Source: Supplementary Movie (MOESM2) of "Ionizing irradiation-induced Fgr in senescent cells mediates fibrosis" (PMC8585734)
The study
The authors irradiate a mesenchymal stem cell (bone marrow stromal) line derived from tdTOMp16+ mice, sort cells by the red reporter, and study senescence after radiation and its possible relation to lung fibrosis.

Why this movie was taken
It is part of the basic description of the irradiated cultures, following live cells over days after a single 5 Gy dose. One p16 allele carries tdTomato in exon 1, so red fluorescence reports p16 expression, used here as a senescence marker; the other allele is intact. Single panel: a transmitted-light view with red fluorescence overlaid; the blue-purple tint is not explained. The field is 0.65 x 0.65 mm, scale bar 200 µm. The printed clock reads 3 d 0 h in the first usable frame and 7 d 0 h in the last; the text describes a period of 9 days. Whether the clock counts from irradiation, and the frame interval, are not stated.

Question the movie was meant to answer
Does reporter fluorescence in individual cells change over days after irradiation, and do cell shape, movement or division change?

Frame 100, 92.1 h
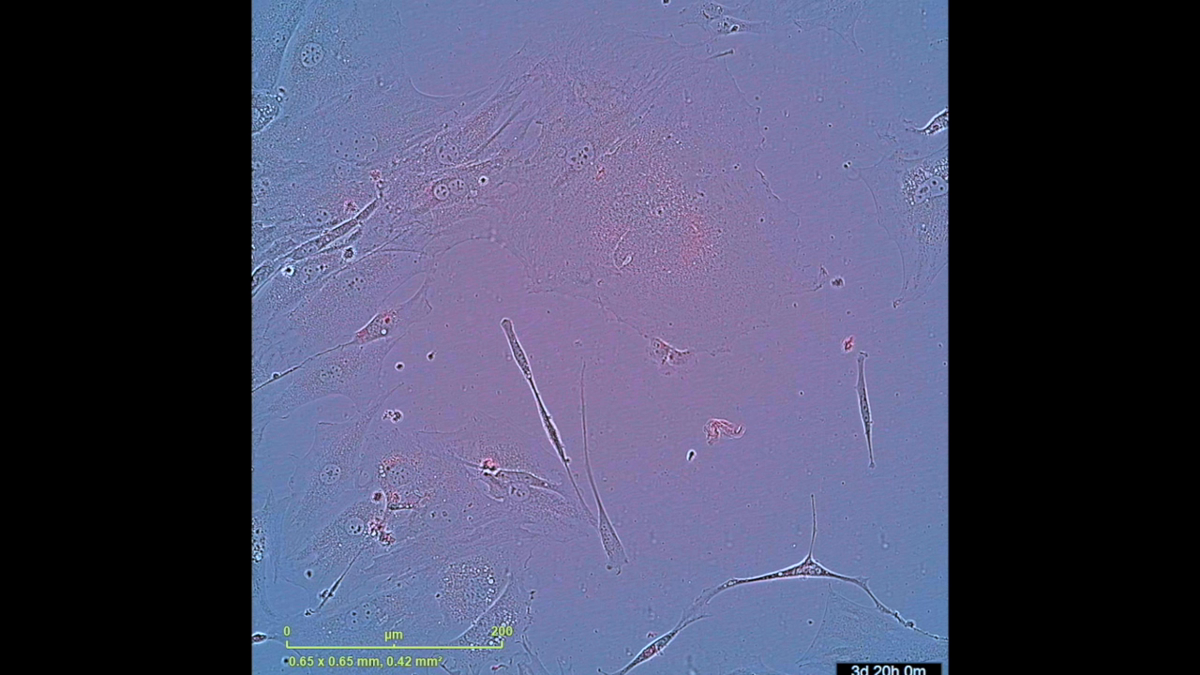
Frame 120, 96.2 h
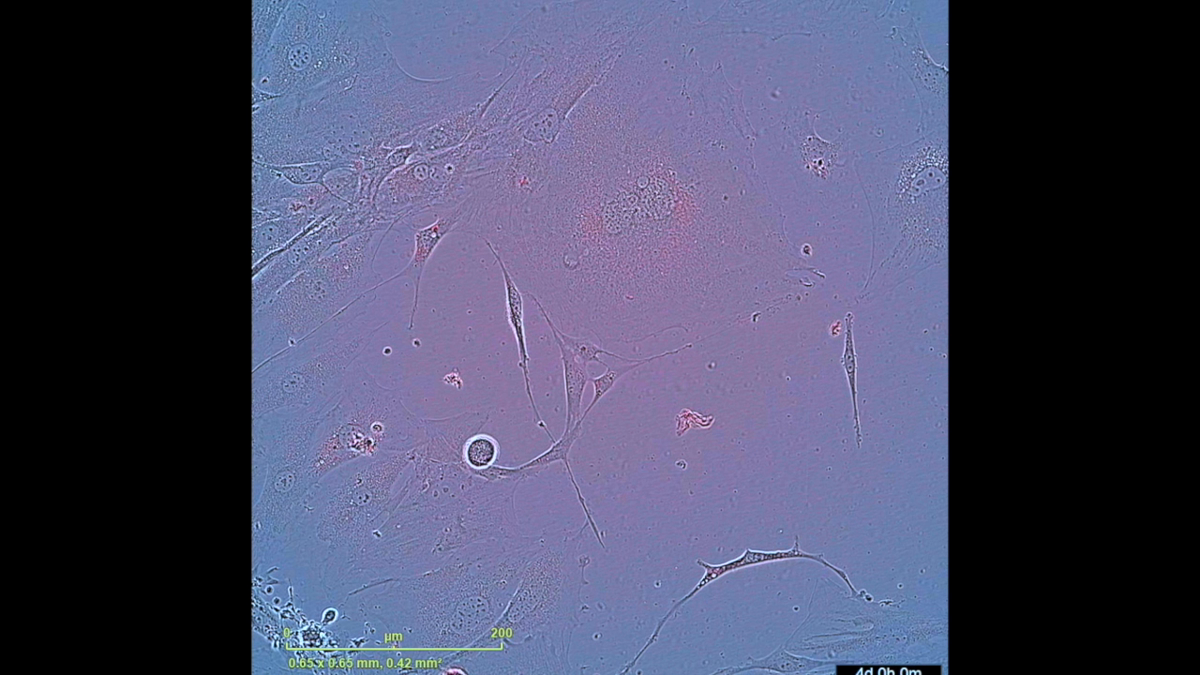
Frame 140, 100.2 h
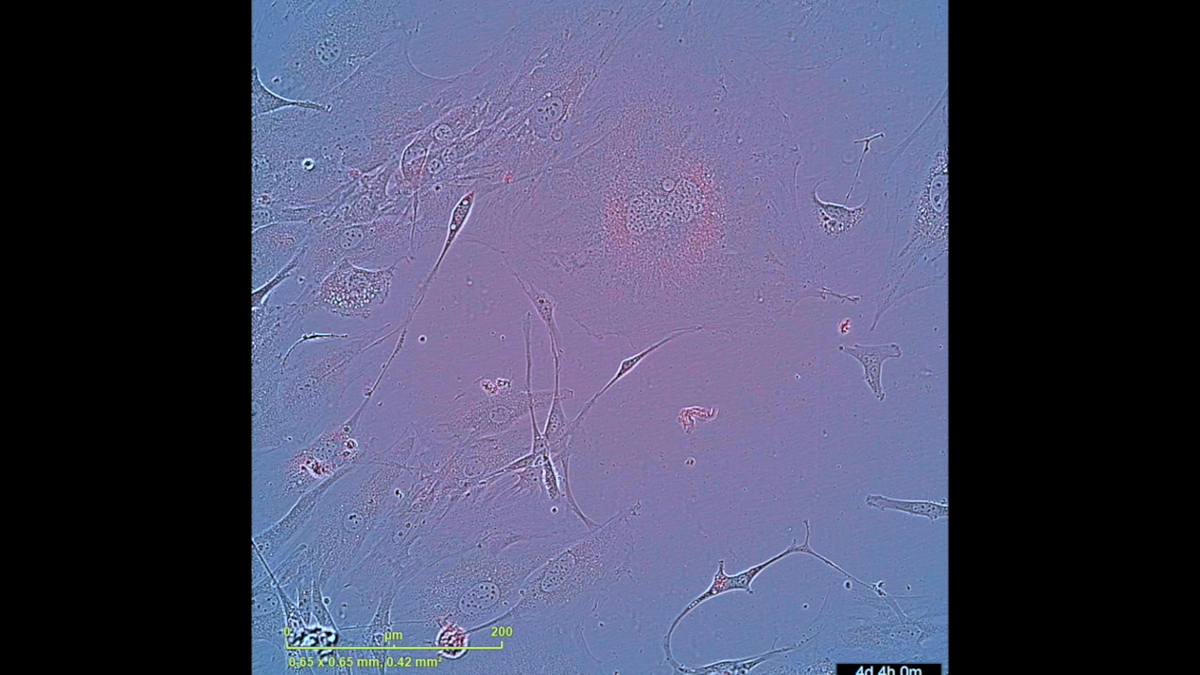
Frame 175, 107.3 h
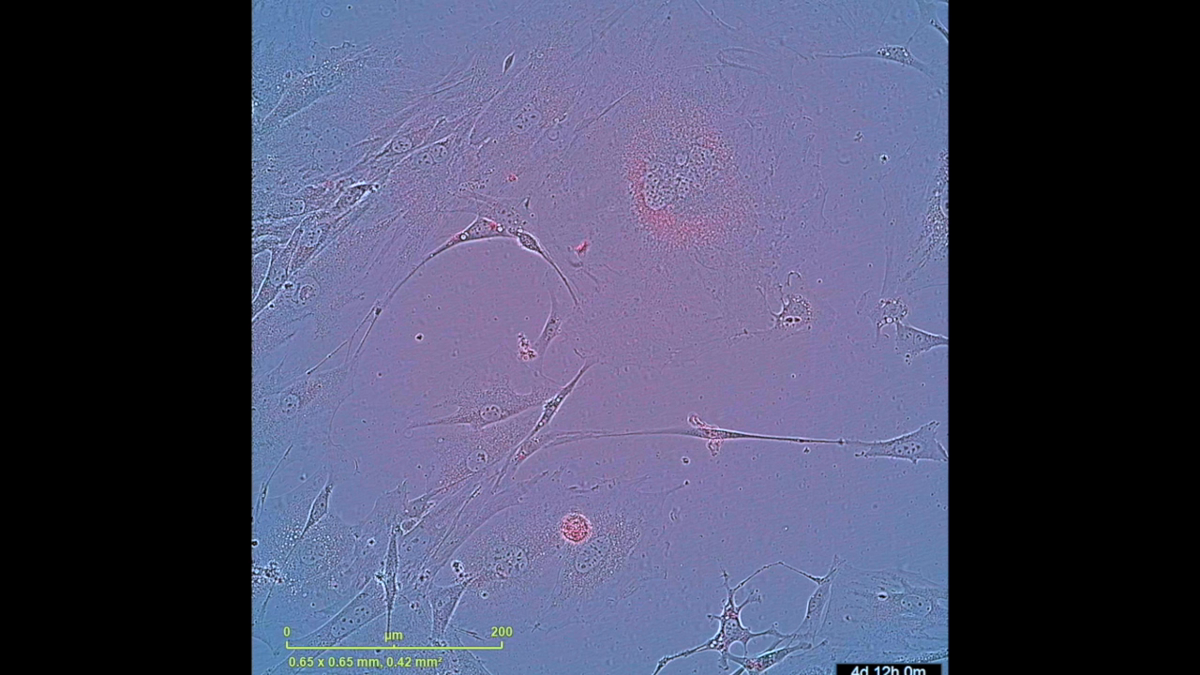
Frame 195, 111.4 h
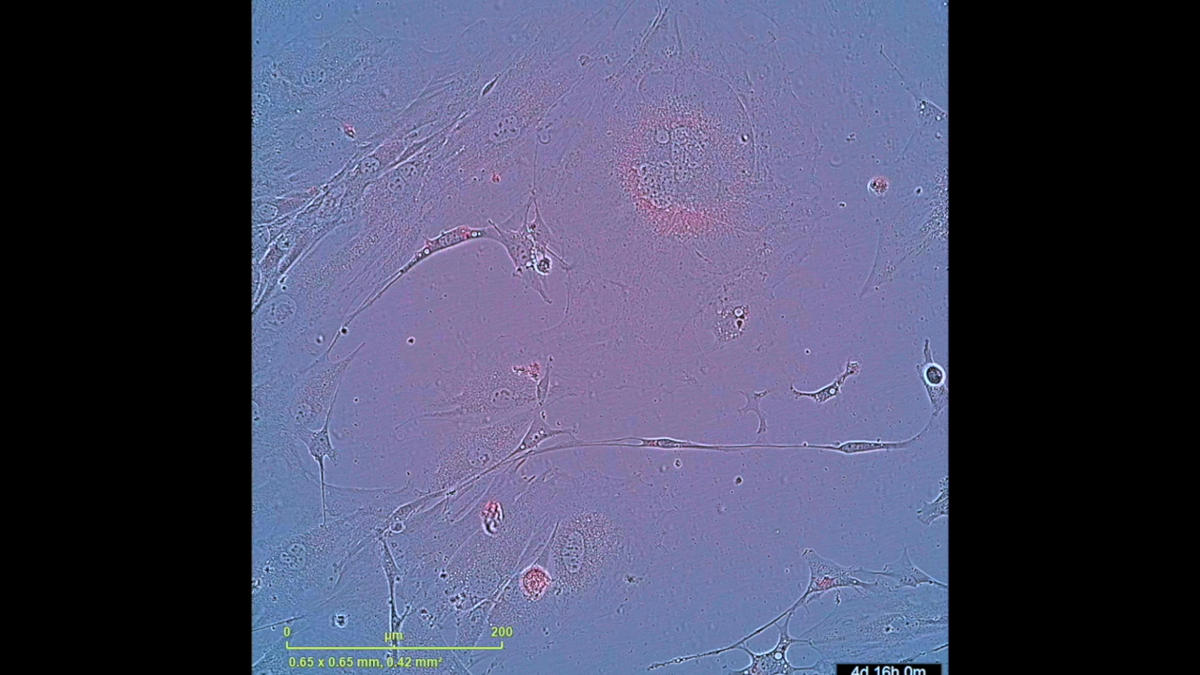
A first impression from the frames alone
Perinuclear red in the giant cell rises three- to fourfold after a probable failed division, then plateaus. The notes measured red summed over the cell and corrected for haze: about double by 4 d 12 h, three to four times by about 5 d 12 h, then level. Gathering or thickening cannot change this total. The rise follows the two-bodied contraction at 3 d 18 h, and the plateau suggests a limited episode or a balance of supply and loss rather than steady accumulation. Tetraploidy and failed cytokinesis can activate arrest pathways in other cells, so p16 induction triggered by failed division rather than directly by dose is a plausible guess. The granular, nucleus-hugging distribution suits lysosomal autofluorescence, lysosome-held tdTomato or engulfed debris as well. Debris uptake is a real rival, since red bodies repeatedly touch this cell, although the doubling precedes the clump seen over it at 5 d 0 h.

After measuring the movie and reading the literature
Giant irradiated cell reddens after a failed division
In one giant, already multinucleated irradiated cell, the red signal roughly doubled over the day or so after the cell balled up, began to split and flattened again as one cell, but with one cell and no colour control the movie cannot say whether the failed division caused it or whether the red is the p16 reporter.

First, what cannot be shown. The claim that failed division induces p16 needs several such cells, giants without the reporter, and a second emission band. The movie has one such cell, one red band and no sister movie. My only internal control, one non-dividing neighbour, came out against my preferred reading.

What is seen: a very large flat cell with several lobed nuclei shows coarse chromatin at 88 h, two joined rounded bodies at 90 h, and one flattened cell at 92 h, later with clustered nuclei. This looks like mitosis with failed or regressed cytokinesis; images are 2 h apart.

Its red then rises. Haze and field colour are steady. With the frame in which it had rounded away as background, summed red goes from 89-102 before division to 136 at 100-106 h, 176 at 116-122 h and 184-207 after 144 h, about two-fold; a second background gives up to three-fold. Three- to four-fold is too high. Local brightness rises about 2.5-fold because the red also gathers. The sum does depend on shape: 109 to 28 on rounding, and a dip at 136-138 h. Spread states of similar area still differ, 109 against 178, so a real increase is likely, but the plateau fluctuates.

Cause: the bend fits best at 90 h, with 84-94 h nearly as good. The cell was already multinucleated and faintly red. The paper's population curve rises from day 3 to day 8, so ordinary delayed reddening would also cover this trace. Against that, the tracked single-nucleus neighbour, without rounding in 33 images, did not rise once debris was excluded: 2.88, 2.03, 3.09. Lower-left flat cells do redden late, but I could not follow them through the picture shift, and red debris lies among them. I lean to shared damage (45%) over a trigger (22%), geometry (18%) or debris uptake (15%).

What the red is stays open: granular, nuclei dark, as in the authors' own still; their gate cuts one continuous cloud; senescent stromal cells are autofluorescent, though measured in green. Sorted red cells do have about 2.8 times the p16 transcript.

The paper reports cells turning red, large and non-dividing, and pictures multinucleate red cells, but follows no single cell. Nearest in print, PMC4562906 traces multinucleate p16-positive senescent fibroblasts to failed mitosis, with slippage alone giving little p16. PMC4505553 links cytokinetic failure to p16 after a week. What remains new is one irradiated cell followed in red through a failed division; a faintly red cell entering mitosis also qualifies 'red cells do not divide', if that faint red is reporter.

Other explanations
(a) Failed division triggers or accelerates the red increase: about 22%. For: order in time, bend at 84-94 h, steeper slope afterwards, flat non-dividing neighbour. Against: n=1; red and multinucleation present beforehand; in PMC4562906 slippage alone gave little p16 and cooperation with Ras appeared at 9 days, not hours.
(b) Pure geometry or overlay effect as the main cause: about 18%. For: sum not conserved on rounding (109 to 28), cell height and spread change, spread-state values range 125-211. Against: spread states of similar thresholded area, 8385 px at 88 h and 8246 px at 126 h, give 109 and 178, and the change lasts 3 days.
(c) Uptake of red debris: about 15%. For: red clumps lie over or near the cell, e.g. frame 238, and debris is abundant. Against: smooth rise begins before that clump, no step after it leaves. Small-particle uptake is not excluded.
These four share 100% on cause. Separately, the fluorophore: tdTomato in cytoplasm or lysosomes versus lysosomal autofluorescence is about even. For autofluorescence: granular, dark nuclear region, same in the authors' day-8 still; slanted sort gate cutting one continuous cloud, 0.99% vs 6.88%; MSC autofluorescence rises with senescence and size, measured at 488/525 nm. For reporter: sorted red cells have about 2.8 times the p16 mRNA and about 3.9 times the p21 mRNA.
Exposure drift: excluded.

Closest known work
Nearest, PMC4562906 (opened): time-lapse of Ras-expressing human fibroblasts; multinucleate senescent cells come mostly from failed mitosis; post-slippage survivors are p16 positive; in p16-luciferase mice an Eg5 inhibitor alone had no significant effect but added to DMBA-TPA. Same: failed mitosis, multinucleate senescence, p16. Different: Ras not radiation, no live p16 trace aligned to one mitosis. Left as new: one irradiated stromal cell with red followed through a failed division.
PMC4505553 (opened): cytokinetic failure in phosphovimentin-mutant mice; p16 mRNA rises from day 7 after wounding and peaks at day 15. Tissue level, slower.
PMC6376004 (opened): autofluorescence follows senescence and size in human MSC; green band.
PMC5343895 (abstract only): multinucleated giant cancer cells after radiation. PMC9332840 (abstract only): review of giant multinucleated cells in senescence.

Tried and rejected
My first draft said a non-dividing neighbour also reddened; repeated with debris excluded and a hand-corrected nucleus track, it did not (2.88 early, 2.03 middle, 3.09 late), so the claim is withdrawn. Tracking lower-left cells through the picture shift failed. Debris-masked sums gave a false deep dip at 132-138 h because the ring itself was masked; redone, a smaller dip stays. Annulus background alone was too noisy. The single red channel is dominated by transmitted light. Exposure drift rejected. Shape-invariance of the sum tested on the rounding frame and failed. Literature searches found no paper aligning a p16 fluorescent reporter to failed mitosis; the index is not complete.

